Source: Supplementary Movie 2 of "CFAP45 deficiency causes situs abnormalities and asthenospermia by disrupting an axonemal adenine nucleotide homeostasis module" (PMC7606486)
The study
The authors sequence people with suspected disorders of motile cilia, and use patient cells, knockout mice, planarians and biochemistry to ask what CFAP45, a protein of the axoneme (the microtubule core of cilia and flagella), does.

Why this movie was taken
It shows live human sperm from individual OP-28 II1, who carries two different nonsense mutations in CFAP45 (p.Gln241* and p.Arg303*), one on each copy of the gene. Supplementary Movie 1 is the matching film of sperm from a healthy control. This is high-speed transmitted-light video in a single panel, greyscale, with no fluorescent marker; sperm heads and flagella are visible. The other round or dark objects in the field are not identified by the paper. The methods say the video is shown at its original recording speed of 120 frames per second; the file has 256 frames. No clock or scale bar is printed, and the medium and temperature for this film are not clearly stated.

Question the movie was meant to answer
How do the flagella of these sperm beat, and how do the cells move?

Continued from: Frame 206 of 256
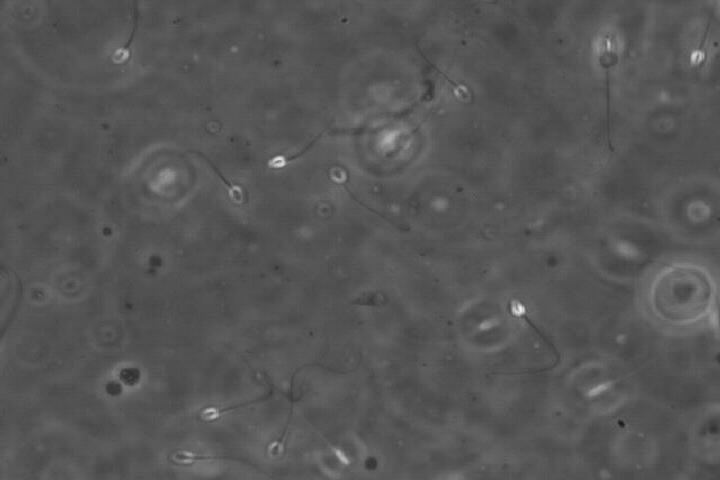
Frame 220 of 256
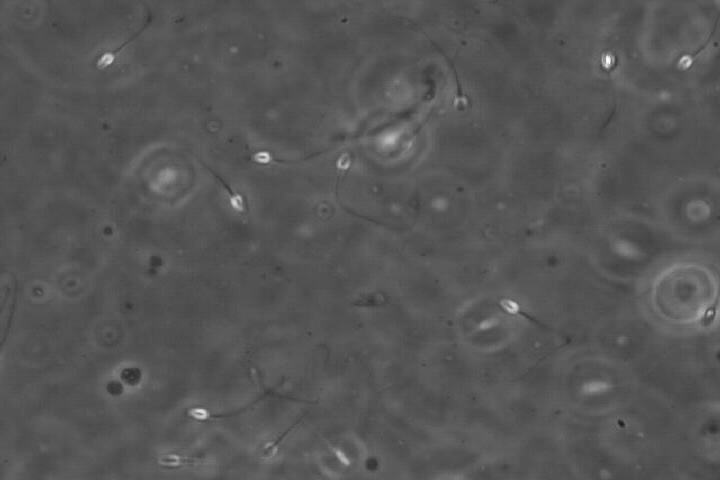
The sperm left of centre again separates building a bend from gaining ground. Its dyneins raise a new bend near the neck and sharpen it to a right angle at mid-tail while the head stays almost still for about 0.05 s. The head then moves nearly one length forward in 0.07 s, as the hook leaves and the shaft straightens. A full cycle takes about 0.1 s (10 Hz), and the cell's heading has now come round by about a full circle since the start. The right-centre sperm likewise advances as its tail straightens and stalls while the next bend builds.

The central sperm repeats its cycle in about 0.09 s, its head narrowing and brightening before the tail fades: a fifth link between beating and rolling or rocking.

In the loaded upper-right cell, the pale head comes to overlie the dark body as much of the tail drops out of focus. That suggests tilting or rolling; the body may partly reflect tilt, so "load" is less certain. The far-right sperm swims back in across the field's edge and brings its narrow, dark head to the round body's rim.

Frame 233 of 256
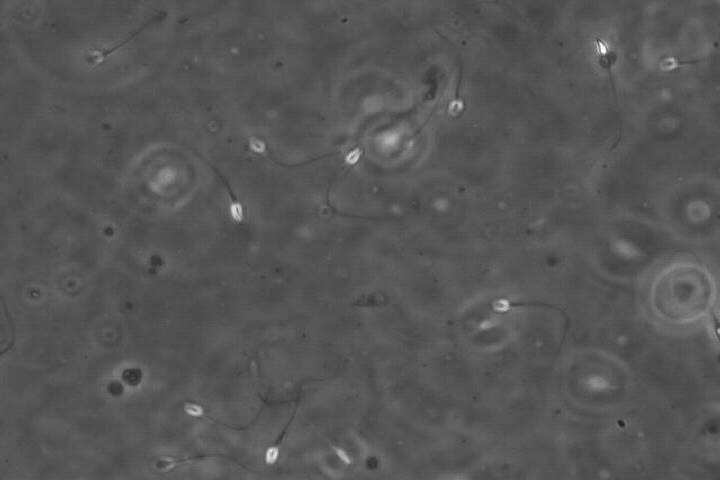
Same-side bending now steers as well as propels the central sperm. Its bend moves from mid-tail to the tip, the shaft straightens, and a new right-angle bend forms on the same side by about 0.09 s (near 11 Hz). Over that beat the head gains about three-quarters of its length and turns by about 20° toward the side of the bend, as expected if unequal dynein action gives the waveform a lasting asymmetry. The tail again fades while the head is narrow and bright, so rolling or rocking still accompanies the beat.

The sperm left of centre also keeps cycling at about 0.1 s. It slips back slightly as the bend sharpens, then advances as the hook leaves, though much of its net shift is sideways.

In the loaded upper-right cell, the pale head again emerges ahead of a distinct dark body at the neck. This weakens my tilt explanation and favours attached material or retained cytoplasm. The far-right sperm travels about a head length beyond the round body's rim, tail trailing, and is leaving the field again, confirming it is free.

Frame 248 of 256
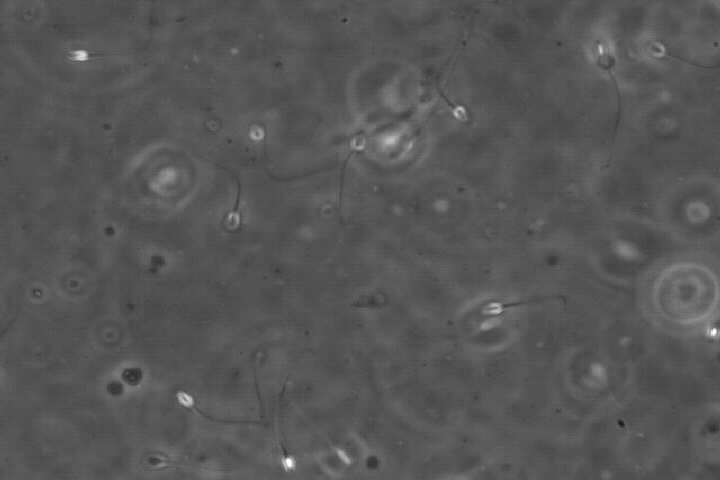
The axonemal oscillator is still running without fatigue near the end of this two-second film, and bend-building remains out of step with forward travel. The right-centre sperm shows it best: its head gains about one length as the old bend leaves and the shaft straightens, then stops, swings aside and slips back by about half a length while dyneins build the next bend and send it into a distal hook.

The central sperm goes from nearly straight to nearly straight in about 0.09 s (11 Hz), its head again narrow and bright before the shaft returns, and gains about three-quarters of a head length. The sperm left of centre still cycles in about 0.1 s, as it did at the start, and gains a similar distance. The upper-left cell advances by about one head length.

The loaded upper-right cell barely moves, its tail only shallowly curved. These mutant sperm therefore retain rhythm and thrust but convert them unevenly, bending their paths as they go; whether that reflects CFAP45 loss or ordinary variation needs the control.

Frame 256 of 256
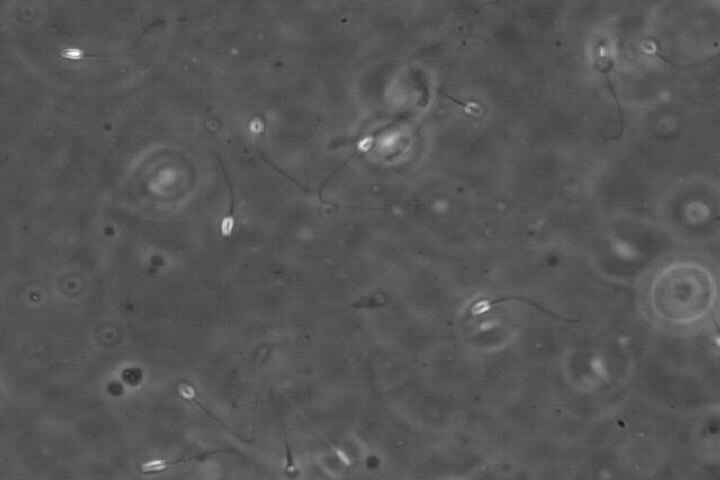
The flagella finish the film as they began it, with dyneins raising bends near the head and passing them tipward. In the sperm left of centre, the bend runs down the tail and leaves a straight proximal shaft within 0.067 s, as the head first swings aside and then gains about half its length. The central sperm is at the opposite phase: a new same-side bend sharpens to a right angle at mid-tail while its head goes from broad to narrow and bright, again linking beating to rolling or rocking. That sperm is now back where it began, having swum a closed loop.

The right-centre head advances over half its length as the distal hook leaves, then a new arch rises behind the neck. The loaded upper-right cell carries a bend along its tail but stays in place, so its axoneme is still active.

Over two seconds, these mutant sperm keep beating and swimming, the circling cells at a steady 8–13 Hz each. CFAP45 is therefore probably not essential for making waves, but whether its loss explains the one-sided bending and circling needs more cells and a matched control.

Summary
In these sperm, dyneins slide axonemal doublets past each other, and linkages turn the sliding into bends that start near the head and travel tipward. By 0.1 s, waves were passing along several flagella. Each circling cell then kept its own steady rate, between about 8 and 13 bends per second (9.9 Hz in the left-of-centre sperm), with no fatigue to 2.1 s. Heads often stalled while a bend built, then advanced as it left the tip, and broad-to-narrow changes in head profile showed beat-linked rolling or rocking.

The whole film changes my reading of the turning: it is mostly sustained circling, not random reorientation. Seven of the ten sperm I could follow throughout turned steadily, by about 220–410°, in loops roughly 3–5 head lengths across. The central sperm ended where it began. Six turned the same way; the right-centre cell went round in the opposite sense. The bottom sperm swam straight, and the top and lower-central ones wavered without circling. The upper-right cell with a body at its neck swung its tail only about two or three times per second for most of the film and stayed put.

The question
The movie answers this clearly in description but only partly as a test of CFAP45. The flagella beat rhythmically with propagating waves (frames 13–46), mainly to one side in the clearest circling cells, while the lower-central tail reverses its bend (frames 83 and 193). The circling cells gain little net distance, while the bottom cell advances about eight head lengths. In the control film, of four sperm followed, three swim nearly straight and none completes a loop, and their tails carry successive opposite bends in an S. Speeds along the averaged path overlap in the two films, if both share a scale and frame rate. So the visible difference is in waveform symmetry and path shape, not in whether cells beat or push. One film of each, with few cells and unstated conditions, cannot show that the mutations cause it; healthy human sperm may also circle near glass. In Chlamydomonas, losing the matching protein alone slows beating and swimming only slightly [PMC6408466].

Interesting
1. Bend side predicts turning. In the left-of-centre, left-neighbour and central cells the traced tail lay to one side in about 85% of frames; in the opposite-turning right-centre cell it lay to the other side in about 80%. It was nearly balanced in the non-circling lower-central and bottom cells. The bright upper-right cell circles with a weaker bias, so the rule is not perfect. Biased dynein activity could steer them. I am fairly confident of the association, not the cause. Test: trace mean curvature against path curvature in patient and control sperm, at and away from surfaces.

2. Head profile and side-to-side swing are locked in two ways. In the circling left-of-centre, central and lower-left cells the head flashes once per swing (for example 9.9 and 9.9 Hz). In the top and lower-central cells it flashes about twice per swing (11.8 against 5.7 Hz in the top cell), as in two straight-swimming controls. In mouse sperm, circling cells make one failed roll per beat and the face they hold sets the direction of the circle [PMC4354980], which could explain both the circling and the one opposite loop. However, the left-of-centre flashes alternate short and long intervals (about 80 and 120 ms), so half-turn rolls that disguise opposite bends as same-side ones remain possible. Confidence is moderate. Test: high-speed three-dimensional holography.

3. The slow upper-right cell carries a dark body at its neck, possibly retained cytoplasm. Load could slow it, but an intrinsic defect is equally possible. Confidence is low. Test: membrane and mitochondrial staining, then beat rate before and after gentle removal of the body.

